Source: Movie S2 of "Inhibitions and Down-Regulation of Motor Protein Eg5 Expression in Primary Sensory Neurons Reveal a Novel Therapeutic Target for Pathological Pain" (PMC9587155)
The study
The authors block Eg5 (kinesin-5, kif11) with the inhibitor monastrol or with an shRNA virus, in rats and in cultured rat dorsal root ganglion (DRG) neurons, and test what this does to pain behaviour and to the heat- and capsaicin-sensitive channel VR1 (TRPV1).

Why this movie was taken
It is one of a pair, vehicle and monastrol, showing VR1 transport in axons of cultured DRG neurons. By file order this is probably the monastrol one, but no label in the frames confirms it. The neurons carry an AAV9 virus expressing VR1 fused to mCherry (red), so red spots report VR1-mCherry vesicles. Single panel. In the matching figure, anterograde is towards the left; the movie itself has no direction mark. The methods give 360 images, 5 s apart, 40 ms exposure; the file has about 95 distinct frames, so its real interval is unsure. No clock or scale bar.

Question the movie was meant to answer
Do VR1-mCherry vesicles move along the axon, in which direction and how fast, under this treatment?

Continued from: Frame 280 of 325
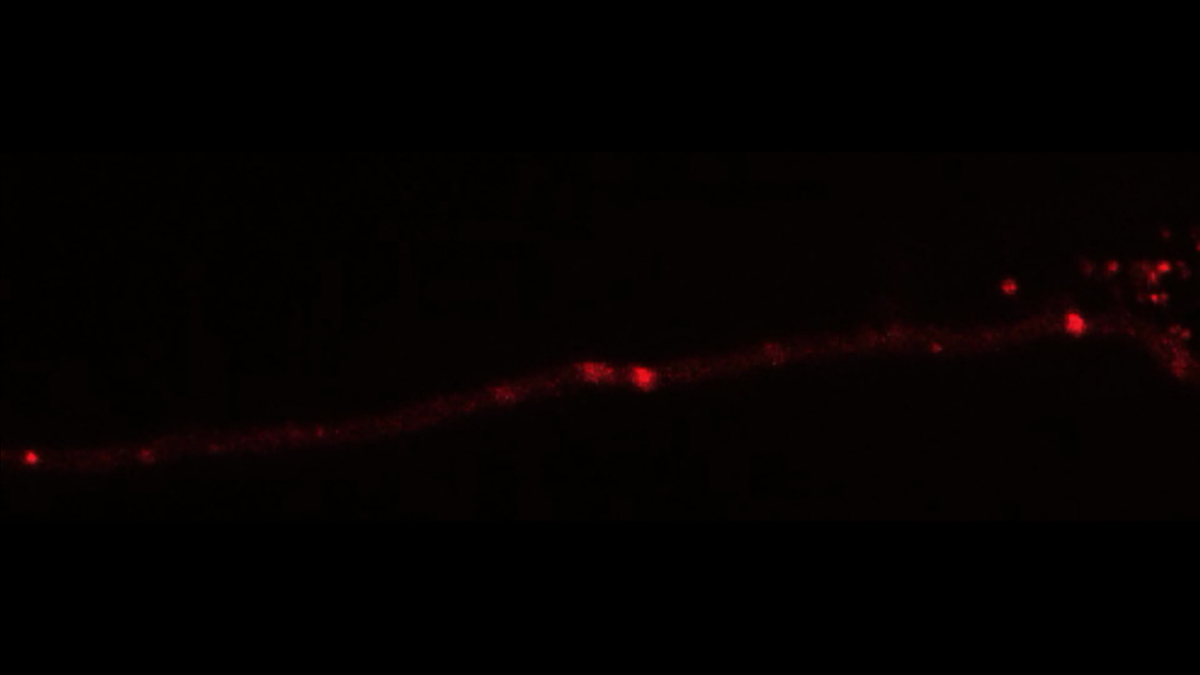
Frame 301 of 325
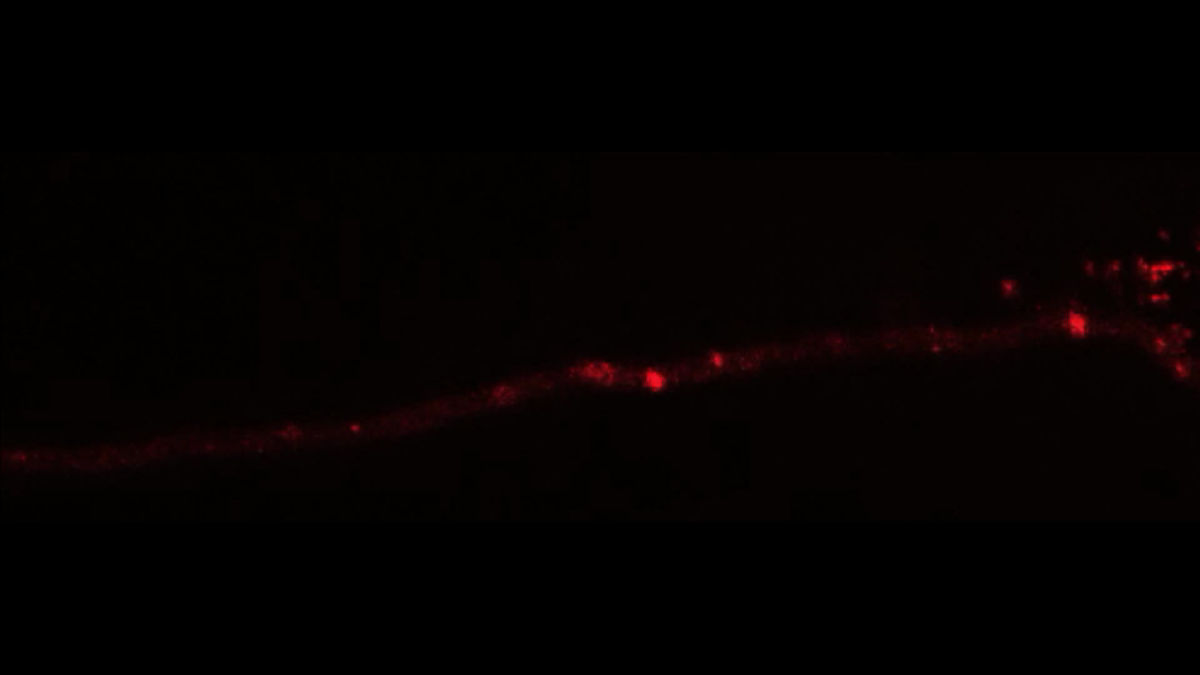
The axon is still moving VR1 both ways, and its sharp vesicle has probably left the imaged stretch. That VR1-mCherry spot was close to the outer edge of the field and is now gone, as expected from one more outward run, although loss of focus would look the same. The dimmer spot behind it has also vanished, with only a faint trace near the edge.

The large carrier has gone a little over half a body-width further toward the crowded end, its shortest step so far, and has separated more clearly from the anchored central cluster. Ahead of it, a new compact spot has appeared about three body-widths away while the outward-travelling patch has disappeared. The two carry the same total signal, and the shift of about three body-widths outward resembles the patch's earlier steps, so its carrier has probably run outward and come into sharper view. A fragment of the large carrier moving the other way is less likely. If outward travel is right, these two should meet next.

A small outer punctum now lies a little under two body-widths nearer the crowded end, suggesting that inward transport, perhaps by dynein, is not limited to the large carriers. The bright counterpart has barely moved.

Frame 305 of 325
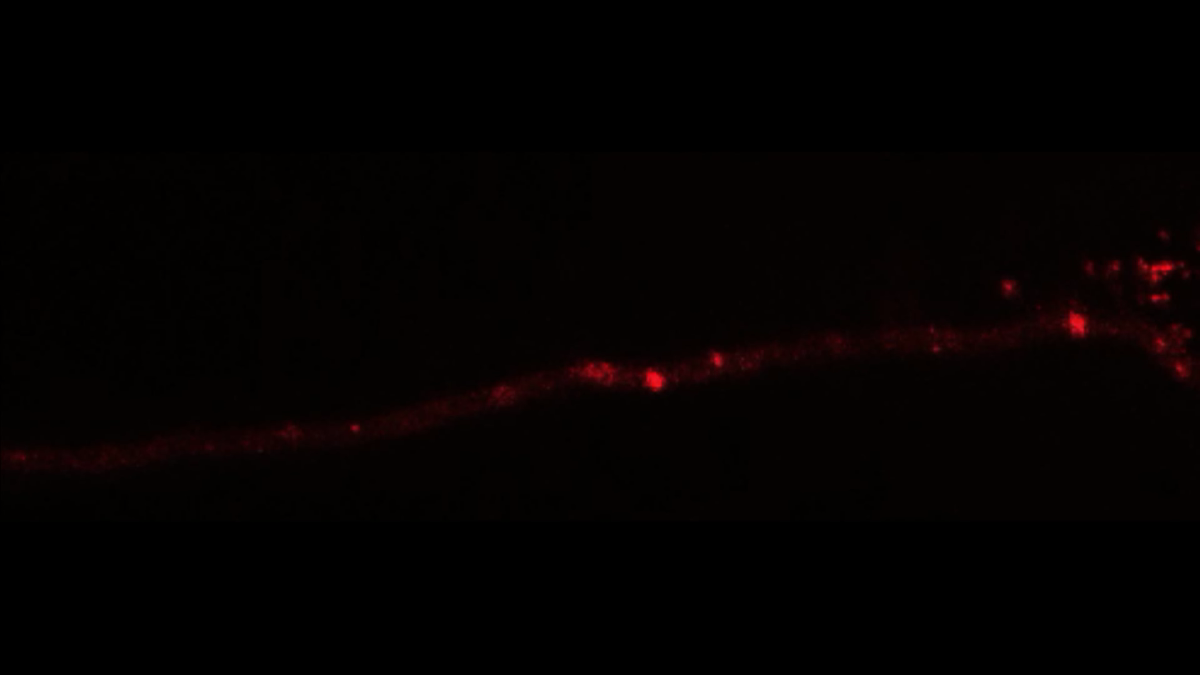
The axon shows no resolvable VR1 transport over this short interval. The large carrier, the compact spot ahead of it, the central cluster it has left behind, the bright counterpart and the small outer punctum all hold their places, and the faint VR1-mCherry speckle keeps its pattern. As before, this is probably one exposure repeated rather than kinesin and dynein cargo stalling together, and it says nothing about monastrol.

The expected meeting of the large carrier and the compact spot therefore remains untested. If that spot is outward-moving cargo, a new exposure should find it touching or beyond the large carrier. If it is a fragment travelling inward, it should lie nearer the crowded end. The large carrier's last short step also cannot yet be called slowing, since one small displacement could be a brief pause within a longer inward run.

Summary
This sensory neuron's axon carries VR1 as membrane cargo. Microtubule motors probably do this work: kinesins outward and dynein back, if the crowded end faces the soma. Times are frame numbers, because real time is unknown. The movie holds only 13 distinct exposures, one every 25 frames, so the still stretches between them are repeated exposures and not pauses.

The largest carrier moved toward the crowded end at each of the 12 changes of exposure from frame 1 to 301, by about half to four body-widths at a time, crossing about two-fifths of the imaged axon. Its bright counterpart barely moved until about frame 101, advanced about four body-widths by 176, then almost stopped.

A smaller, sharp VR1-mCherry vesicle apparently ran the other way from about frame 101. It met the large carrier at 176, lay beyond it at 201, and was gone from the outer axon by 301. Its identity is inferred across jumps. A second, slower group of spots also worked outward, apparently passing the counterpart between 101 and 130. The large carrier joined the central cluster at 251 and emerged by 280, leaving the cluster behind.

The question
This movie answers it partly. VR1-mCherry vesicles do move, and in both directions. Frames 1, 101, 176, 243 and 305 show the large carrier's net run toward the crowded end, retrograde if the figure's orientation applies. Frames 101, 176, 201 and 243 support opposite, probably anterograde, travel by the sharp vesicle.

Speed in micrometres per second cannot be obtained without a reliable interval and scale; only ratios within the movie are safe. If this is the monastrol movie, the drug did not abolish either direction. The companion movie, also unlabelled, shows mainly one carrier moving away from its crowded end and no clear inward run. Traffic here is thus, if anything, busier, but two axons with unknown scales, one of each, cannot show whether the drug slowed transport or reduced the number of moving carriers.

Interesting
First, the sharp vesicle covered roughly two and a half times the large carrier's distance between frames 101 and 243. Size, drag or motor type could explain this. Confidence is moderate, because identity is inferred. Faster imaging with single-vesicle tracking and Rab7 or LAMP1 co-labelling would test whether the large body is a late endosome or lysosome.

Second, VR1 clusters persist at two places near mid-axon, and the large carrier passes both. The patch uncovered at 226 matches, in place and strength, one present before the carrier arrived, so it was probably stationary membrane. A small punctum near the crowded end also held its place throughout. These could be ER, plasma-membrane or cargo-holding sites. Confidence is high for position and low for identity. ER or surface-VR1 labelling and local photobleaching would test this.

Third, opposing carriers touched at 176 and then separated, suggesting passage on different microtubules; their joint signal at contact was close to the sum of the two before. The bright counterpart and a dimmer spot seem to have passed in the same way between 101 and 130. Confidence is fairly high for separation if identities hold, but low for the tracks. Two-colour photoconvertible VR1 could reveal exchange, and super-resolved microtubule imaging could reveal the tracks.

